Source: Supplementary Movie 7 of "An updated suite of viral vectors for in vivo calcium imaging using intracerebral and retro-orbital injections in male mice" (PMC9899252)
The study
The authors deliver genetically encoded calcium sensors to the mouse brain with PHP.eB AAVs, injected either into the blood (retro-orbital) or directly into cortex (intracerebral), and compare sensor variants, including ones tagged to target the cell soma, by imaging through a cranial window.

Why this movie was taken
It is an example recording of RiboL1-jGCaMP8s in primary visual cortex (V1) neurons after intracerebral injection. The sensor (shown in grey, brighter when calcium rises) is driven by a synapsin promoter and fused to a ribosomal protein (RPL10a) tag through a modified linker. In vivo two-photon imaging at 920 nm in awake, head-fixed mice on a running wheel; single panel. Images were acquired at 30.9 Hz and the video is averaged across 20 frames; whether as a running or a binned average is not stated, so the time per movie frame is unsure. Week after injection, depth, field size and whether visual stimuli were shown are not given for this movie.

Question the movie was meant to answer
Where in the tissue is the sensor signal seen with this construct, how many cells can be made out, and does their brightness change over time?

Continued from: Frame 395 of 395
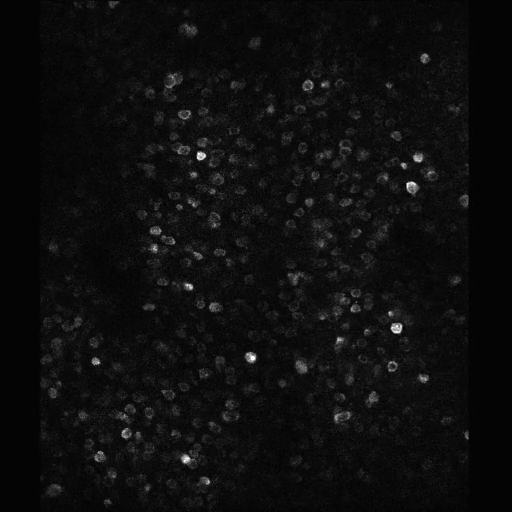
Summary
V1 neurons in an awake mouse raise somatic calcium when they spike, and pumps and buffers then clear it. jGCaMP8s, tethered to ribosomes through RPL10a, reports this mainly as cytoplasmic rings around dark nuclei. Two kinds of change overlap. First, single neurons and small groups had bouts lasting several to about 15 frames: a central soma peaked near frame 37; the right-central ring near 38, 100, 156, 169, 219 and 330; three or four neighbours together at 156, fading by 163; a left ring from 291 to a peak near 297; and the ring near the top at 99, 272, 297, 316, 335 and 356. Second, much of the field changed together, briefly near 100 and 156, then strongly at about 200–250 and 266–291, and weakly at 328–345. In the two strong episodes the very bright somata, mostly on the right, averaged 50–60% above their early level, while a set of left-side cells dimmed. The same gains and losses recurred, and some shapes changed, which fits a repeated tilt or depth shift of the tissue; a shared activity state could add to it. Lateral position stayed fixed. Neuropil stayed dark throughout.

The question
The movie answers this partly. Location is clear at this resolution: the signal sits in somata, mostly in cytoplasmic rings, with few visible processes and nearly black neuropil. Untagged jGCaMP8 is also nuclear-excluded (PMC10060165), so the rings do not prove tethering; the dark neuropil is the better sign. In the paper's untagged jGCaMP8m example a haze fills the space between cells, but that is a different variant delivered through the blood. The number is approximate: 250 to 300 cells in frame 1, depending on how faint a ring is counted. Brightness does change, best shown by two-fold changes in cells with persisting outlines, such as the neighbours at 148–163, the left ring at 291–309 and the top ring at 348–364. Neighbouring frames share averaging over about six frames. If this is the stated 20 acquired frames, a movie frame is probably about 0.1 s and the recording about 40 s. Spikes were not recorded, and without a structural marker calcium and movement cannot be fully separated.

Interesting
First, the two strong field-wide episodes reuse one pattern: brightness changes across cells correlate at about 0.7 between them, and nearly all the cells that dimmed most in the first dimmed again in the second. In awake mice axial shifts of several microns occur, though somata are thought to change little over a few microns, and running also raises V1 responses (PMC7318612). I am confident the pattern recurs, fairly confident that movement contributes, and unsure how much is calcium. Logged running and a calcium-independent red marker or fast z-stacks would separate these.

Second, about a dozen very bright somata, several filled across the nucleus, persist throughout but are not steady, rising together in the episodes above. They may contain excess or nuclear sensor; nucleus-filled cells expressing GCaMP6m were less responsive in one study (PMC9699699). Confidence in the cause is low. A nuclear marker, sensor immunostaining and calcium-insensitive excitation would test it.

Third, small groups share bouts: the neighbours at 156, three close cells at 197–203, and distant pairs such as the top ring and a ring beside the dark zone at 356. More cells peaked together than in time-shuffled traces, but movement also synchronises cells, so confidence in common input is low to moderate. Repeated stimuli, motion-corrected correlations and simultaneous cell-attached recording would test this.

